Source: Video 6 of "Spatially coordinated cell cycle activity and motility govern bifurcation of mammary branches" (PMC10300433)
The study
The authors culture embryonic mouse mammary glands with their surrounding mesenchyme, film them by confocal microscopy, and examine cell cycle status and cell movement as branches elongate and as tips bifurcate (split).

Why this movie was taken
It belongs to the bifurcation set, with nuclei tracked automatically. Explant from an E13.5 K14-Cre;R26R-Fucci2a-flox/wt embryo, cultured 5-6 days before imaging; no drug treatment is stated. The epithelial Fucci2a reporter marks nuclei in S/G2/M (cyan) or G1/G0 (magenta); the signal is temporarily lost during mitosis. Single panel, 3D view in a box: a maximum intensity projection of both colours with tracks, and a view with tracks coloured by velocity (dark/blue = low, yellow/white = high). The grey outline is probably the epithelial surface rendering and the small white dots probably detected nuclei. One 3D stack every 20 min; printed clock (h:min) 00:00 to 26:20; the sequence may replay between views. Scale bar 30 µm.

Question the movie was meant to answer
How do epithelial cells move in different parts of the branch, and does their speed change over time as the tip changes shape?

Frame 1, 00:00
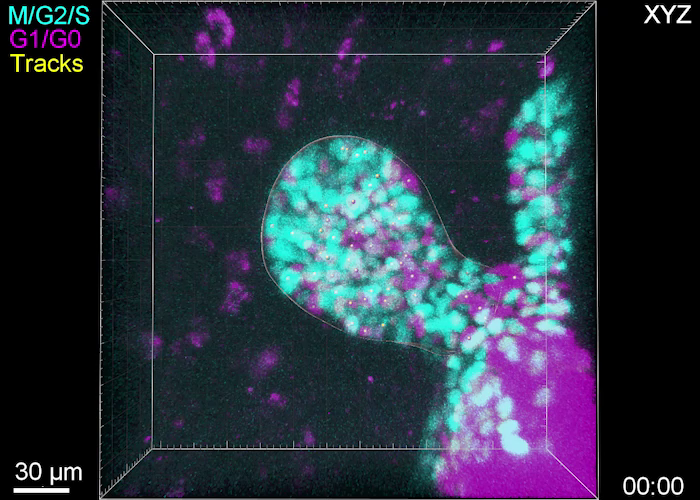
The mammary epithelium is a solid, multilayered tree of cells growing into mesenchyme, which supplies growth factors and matrix; basement membrane normally separates the two tissues. Its branches lengthen and multiply as tips advance and split. In mammary organoids, epithelial cells are motile and move between bud, cleft and stalk (PMC10112963), so a tip can be reshaped by cell movement as well as by division. Fucci2a reports each epithelial nucleus's cycle phase, and tracking asks whether cells in the tip, its flanks and the neck move differently, and whether they slow or speed up as the tip changes shape.

At the start, the branch ends in one rounded bulb, roughly 90–95 µm across, joined by a narrower neck to the rest of the epithelium; no cleft is visible, so the tip has not visibly split. The bulb is strongly proliferative: S/G2/M nuclei dominate, especially along its leading margin, while G1/G0 nuclei are interspersed and appear more often inside the bulb and toward the neck. Pale nuclei may be passing through G1/S or simply overlap in projection. The dense G1/G0 signal at the base probably marks older, less proliferative epithelium, though saturation or autofluorescence could contribute. The scattered signal in the mesenchyme is probably autofluorescence. No movement can be judged yet.

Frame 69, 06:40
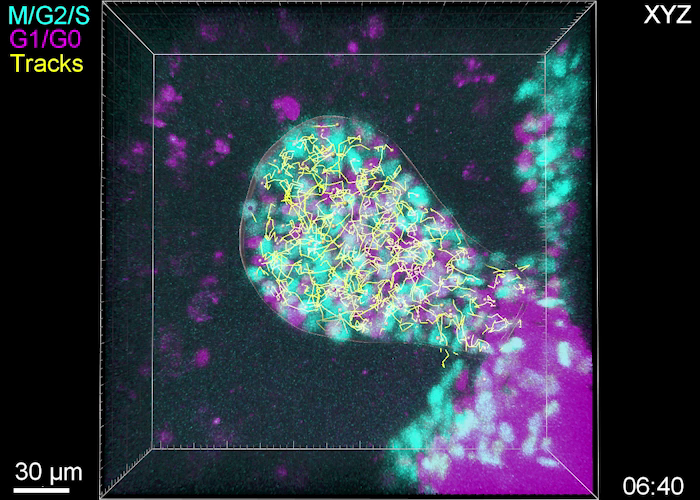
The tip is still growing as a single unit while its cells rearrange inside it. Its leading margin has advanced roughly 10–12 µm into the mesenchyme, slow enough that whole-explant drift could account for some of it. The rounded bulb has become more of a teardrop as the concave flank next to the neck straightened, and no cleft is visible.

Tracked nuclei take short, sharply turning paths that cross one another throughout the bulb, instead of streaming together toward the front. Epithelial cells are therefore probably exchanging neighbours, with net advance arising from small biases in this wandering plus growth, though projection of different depths and linking errors exaggerate the tangle. A few paths along the neck look straighter and run with its axis. Each path covers at most about the last 6 h, so the thickening mesh is mainly history filling in, not acceleration.

G1/G0 nuclei are now more common within the bulb and along its margin, suggesting that some S/G2/M cells divided and their daughters entered G1; S/G2/M nuclei remain abundant.

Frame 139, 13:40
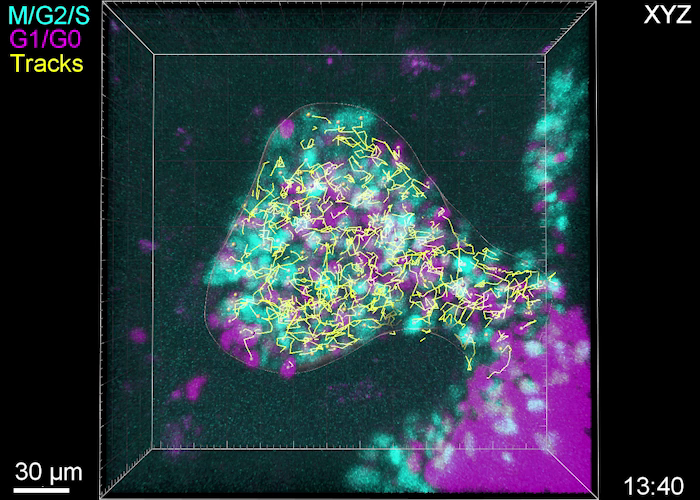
The tip has stopped advancing as one rounded front and is broadening, probably the start of bifurcation. Its lower leading corner has pushed nearly 35 µm into the mesenchyme, at about 3.5 µm/h until 11 h and roughly twice that afterwards, while the opposite shoulder has moved out only about 6 µm. The margin between them has advanced 2–4 µm and flattened, giving a triangular bulb. In mammary organoids, most buds also flatten before they cleave (PMC10112963). No clear cleft separates two daughter tips yet. The unequal advance within one bulb makes simple explant drift an unlikely explanation. The lower flank has become concave where bulb meets neck.

Epithelial cells still take winding, crossing paths, so broadening probably comes from locally biased wandering and uneven advance; slower cells at the mid-front are possible, but these tracks are not coded for speed. S/G2/M nuclei persist along the front, while G1/G0 nuclei are grouped at the lower corner and in the interior, so outgrowth is not simply matched to S/G2/M cells. The G1/G0 signal drops abruptly everywhere, mesenchyme included, between 10:00 and 10:20; this is an imaging change, so the apparent loss of G1/G0 cells at that moment is not cell-cycle entry.

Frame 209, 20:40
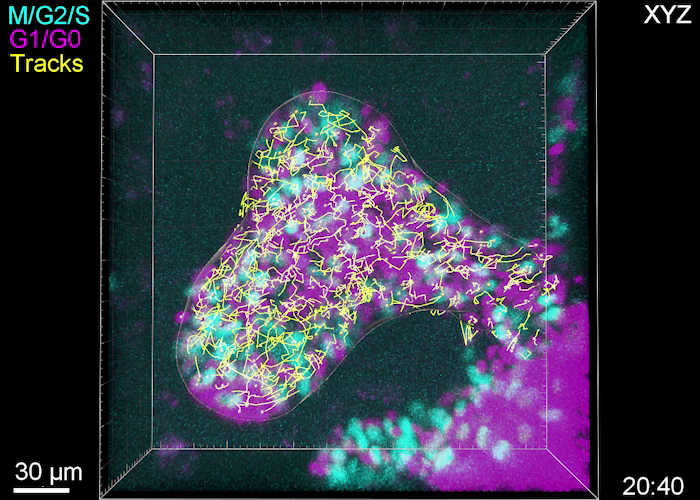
The tip has now bifurcated into two unequal daughter tips. A shallow cleft became recognisable around 15:20–16:00 and deepened to about 11–12 µm. The lower daughter advanced roughly 30 µm over the interval and the upper only about 5–10 µm, while the epithelium between them drew back by about 6 µm. The cleft therefore seems to form mainly because the daughters grow past a mid-front that has stopped advancing, with a smaller contribution from inward displacement. Local restraint by matrix or mesenchyme is possible, but neither is labelled.

G1/G0 nuclei now dominate the centre and much of the neck, whereas S/G2/M nuclei remain common in both daughters, suggesting that cycling is becoming concentrated in the new tips. The lower daughter's very end still carries a G1/G0 cap, so leading position and S/G2/M do not coincide.

Winding paths persist throughout, so cells still rearrange during the split. A few tight, knotted paths beside the cleft hint at confined movement there, but the velocity-coded view is needed to test this.

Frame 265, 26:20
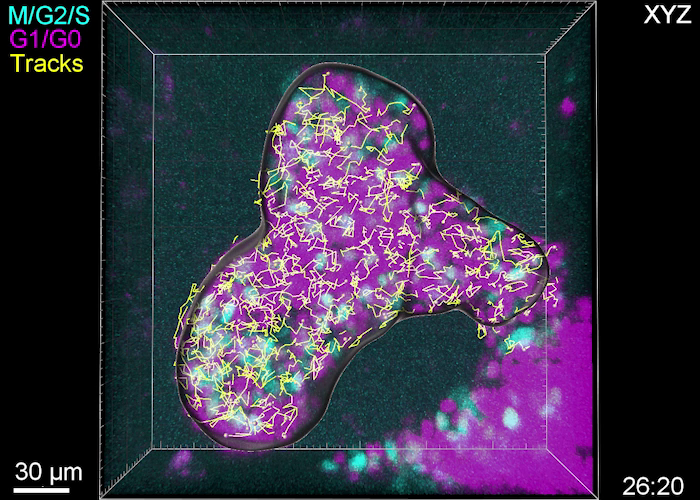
The two daughters are growing apart and becoming separate tips. Each has advanced roughly 15–18 µm in opposite directions, which drift cannot explain. The lower daughter gained most of this before about 24:20 and then slowed, while the upper barely moved until about 22:40 and then advanced quickly. The upper daughter has also swollen on its neck side, turning that smooth slope into a sharp angle, so it now has its own bulb.

The cleft has sharpened and its base sits perhaps 8–10 µm further in. The lower daughter's outer flank also draws back by about 6 µm after 24:00, so part of this deepening may be sideways tissue shift instead of local retraction at the cleft.

Winding paths persist everywhere, so separation does not require cells to stop rearranging. Central paths look more compact than many in the lower daughter, but projection prevents a speed comparison.

G1/G0 nuclei now dominate, with S/G2/M nuclei clearest in the lower daughter and sparser in the upper, which weakens a simple link between S/G2/M abundance and advance. S/G2/M signal also declines in neighbouring epithelium, so culture-wide slowing or bleaching may contribute, although bleaching alone would not raise the G1/G0 signal as seen here.

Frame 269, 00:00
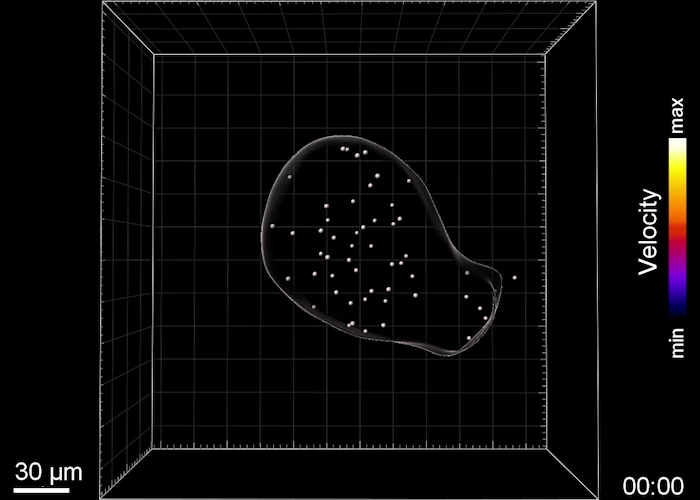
The tip has not fused back into one bulb: the clock has returned to 00:00, and the same bifurcation is replaying with cell speed as the readout. The epithelium is again a single rounded bulb on a short neck. No tracks are drawn yet, so nothing can be said about speed.

Only about fifty nuclei are marked, far fewer than a solid bulb this size should hold, so tracking probably samples a subset of cells. They are spread through the interior and along parts of the margin, but few lie in the neck and almost none where it joins the bulb, so early comparisons with the neck will be weak.

If local slowing helps form the cleft, cells at the mid-front should become slower than those in the future daughters before about 16:00. If slowing only follows the split, it should appear later. The scale is unnumbered, so speeds will be relative, and tissue advance may add to individual cell movement.

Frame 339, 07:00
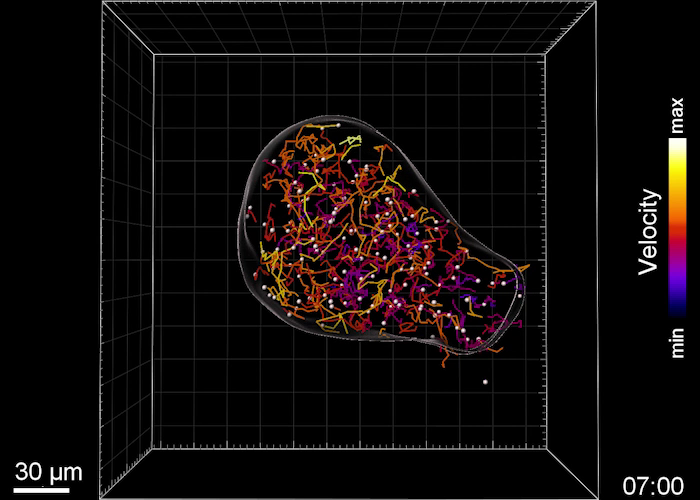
Before any cleft exists, epithelial cells already move at different speeds in different parts of the branch. Most neck cells take slow, short paths, while many bulb cells move at intermediate to high speed, with the fastest near the upper shoulder and, from about 04:40, the lower leading margin. The bulb front advances about 10–12 µm over these 7 h, but fast paths turn sharply and point many ways, so tissue advance alone cannot explain them. Probably tip cells remodel their adhesions more readily, letting them exchange neighbours, whereas neck cells are held more firmly.

The bulb is not uniform: slow cells mix with fast ones, and a compact slow group lies in its lower interior. The few mid-front paths look slower than those nearer the future daughters, a tentative hint of early local slowing.

Each path is nearly one colour, probably the track's average speed, so slowing within a cell's path would be hidden. The rise in marked nuclei probably reflects detection more than division.

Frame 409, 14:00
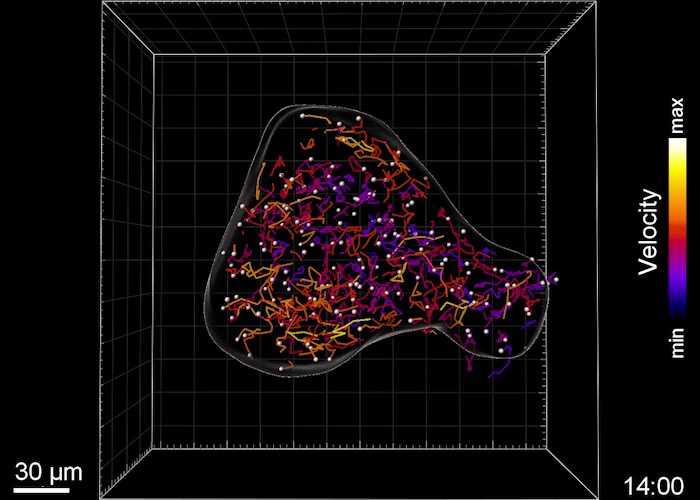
Slow-moving cells increasingly occupy the bulb's core before any cleft appears, while many cells in the future lower daughter stay fast. From about 10:20, slow paths spread through the centre and the interior behind the upper shoulder, where several fast paths had been at 07:00; they rise from almost none of the core's paths to about a quarter. Faster paths persist along the upper flank and in the lower daughter, whose corner advances roughly 33 µm as the mid-front margin moves only about 3 µm. The neck is briefly mixed around 10:00–12:00, with some fast paths where it joins the bulb, and is mainly slow again by 14:00.

Core slowing is therefore probably not merely a consequence of splitting. Mid-front paths are intermediate: fewer are fast than at the lower corner or upper shoulder, yet hardly any are truly slow, so any early local slowing there is mild and the strongest change is internal. Core cells may be held by stronger adhesion while cells near the daughters keep exchanging neighbours, but adhesion is not labelled. Fast paths in the lower daughter often run across its advance, so outgrowth alone does not explain their speed. Each path carries one average for its whole life, so the change reflects which tracks occupy the core; it does not show single cells decelerating, and some averages may include later movement.

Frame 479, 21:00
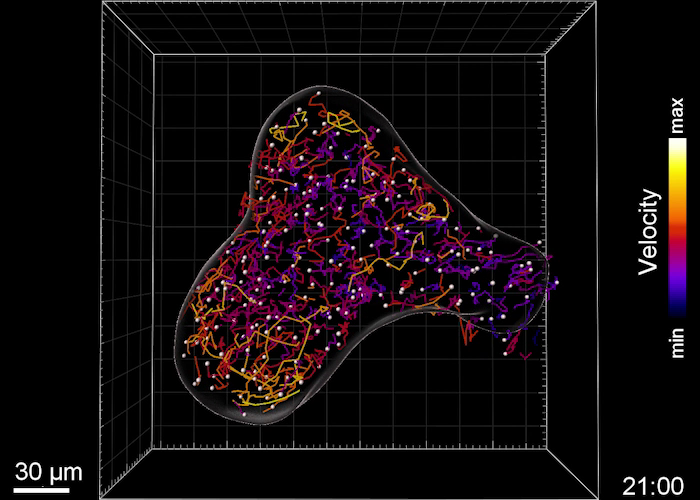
Cell movement is sorting into fast daughter ends and a slow centre as the tip splits. Slow paths now fill much of the core and neck, and have spread into the base of the lower daughter, where fast paths ran at 14:00. The fastest cells persist at that daughter's far end and outer flank, and from about 16:20 a few mark the upper daughter's end. Cells beside the deepening cleft are mostly intermediate, slower than the leading cells but not the slowest, and slow paths appear there only by about 18:00, after the cleft is visible, so cleft formation does not require local arrest. In mammary organoids, cleft cells likewise move more slowly than branch cells, at speeds close to those of stalk cells (PMC10112963). Probably the core is becoming neck-like and restrains its cells while the ends stay fluid. A few fast core paths show that the boundary is not strict.

The lower daughter advances nearly 30 µm and the upper about 10 µm, though the neck shifts similarly to the upper daughter, so some of its advance may be whole-tissue movement. The mid-front recedes by about 7 µm, leaving some paths outside the outline.

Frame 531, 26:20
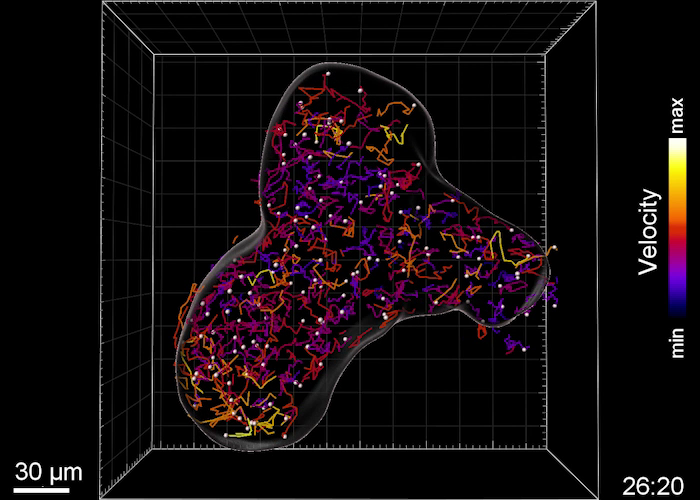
The two daughters are separating while fast cell movement retreats to limited zones in their ends. In the lower daughter, fast looping paths filled much of the bulb at 21:00; the fastest now occupy mainly its extreme end and outer flank, while slow to intermediate paths fill its base. This daughter gained most of its roughly 15 µm before about 24:20. The upper daughter also advances about 15 µm, nearly all after 22:40, with only a few fast cells, chiefly in its new neck-side shoulder, so outgrowth does not simply track cell speed. Growth or coordinated displacement probably contributes.

A slow zone spans the upper daughter's base, where slow paths already lay before the split, so the daughter seems to be growing out beyond it. Cells beside the cleft have become slower on average but do not stop, consistent with branch bases becoming neck-like. However, faster paths appear in the neck after about 24:00, weakening the view that neck cells stay firmly held. Fewer nuclei are still followed in the last 3 h, so late regional comparisons are less secure.

The lower daughter's outer flank recedes by about 6 µm after 24:00, leaving fast paths outside the outline that record earlier positions, and tissue shift may account for some cleft deepening.

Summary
The mammary epithelium is a multilayered tissue whose cells keep moving and cycling as the branch grows into mesenchyme. At 00:00 it ended in one rounded bulb rich in S/G2/M nuclei. By 07:00 the front had advanced about 10–12 µm, while epithelial cells followed winding, crossing paths, probably exchanging neighbours. Bulb cells generally moved faster than neck cells.

From about 08:00, and faster after 11:00, the bulb broadened unevenly into a triangle; from about 10:20 slow paths spread through its core. A cleft became recognisable at about 15:20–16:00. Two unequal daughters then grew apart as the mid-front receded, by about 7 µm at 21:00 and 15 µm at the end, so the cleft reflects both outgrowth and inward displacement, with some late tissue shift likely. By 26:20 fast cells were confined mainly to the larger daughter's far end and outer flank and a few places in the smaller daughter. G1/G0 nuclei became more prominent in the centre, then overall, a rise that follows and exceeds an artificial drop in G1/G0 signal at 10:20; another bifurcating branch from this study also gains a G1/G0 centre and stalk with S/G2/M cells in both daughters. Probably cells in the core become neck-like and less mobile while the ends stay fluid, but adhesion and matrix were not labelled.

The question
Partly answered. Epithelial cells wander everywhere, but speed differs by region: at 07:00 many bulb cells outpace neck cells, and by 14:00, before a cleft exists, the core holds many slow cells while the future larger daughter and the opposite flank stay fast. The larger daughter's end keeps nearly the same speed throughout. Mid-front cells are intermediate before the split, only mildly slower than those near the future daughters; slow paths appear there by about 18:00, after the cleft is visible, and increase to the end without movement stopping. Slowing therefore begins in the core and later includes the cleft, broadly like organoids, where cleft and stalk cells are slower than branch cells (PMC10112963), but slowing does not clearly predict the cleft site. In this study's elongating branch, cells instead stream along the axis, fastest toward the tip, so the winding paths here are not simply what tracking produces. Limits are one explant, an unnumbered scale, one average speed per track, which hides changes within a cell, projection, few marginal tracks and uncorrected tissue shift. Late faster neck paths also complicate the pattern.

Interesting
First, G1/G0 cells cap the larger daughter's leading corner at 13:40 and remain at its end at 20:40. Leading cells may pause cycling while invading, or may simply have divided recently. I am fairly sure of the cap, and G1/G0 nuclei also line daughter margins in the study's other bifurcating branch, but I am unsure of its meaning. Tracing individual cells through mitosis, with EdU labelling, would test this.

Second, the smaller daughter advances about 15 µm late, nearly all after 22:40, with few fast cells, so outgrowth may rely on coordinated displacement or growth as well as individual motility. Confidence is moderate, because tissue shift could contribute. Subtracting local tissue motion and blocking division or actomyosin separately would distinguish these.

Third, the slow zone across the smaller daughter's base at 26:20 lies where slow paths were already gathered at 14:00, before the split. A slow core may thus prefigure the new neck as the daughter grows out beyond it, perhaps because cells there hold their neighbours more firmly. Confidence is low to moderate, given projection. Membrane-labelled neighbour-exchange measurements in 3D, with staining for E-cadherin and basement membrane, could test it across many bifurcations.

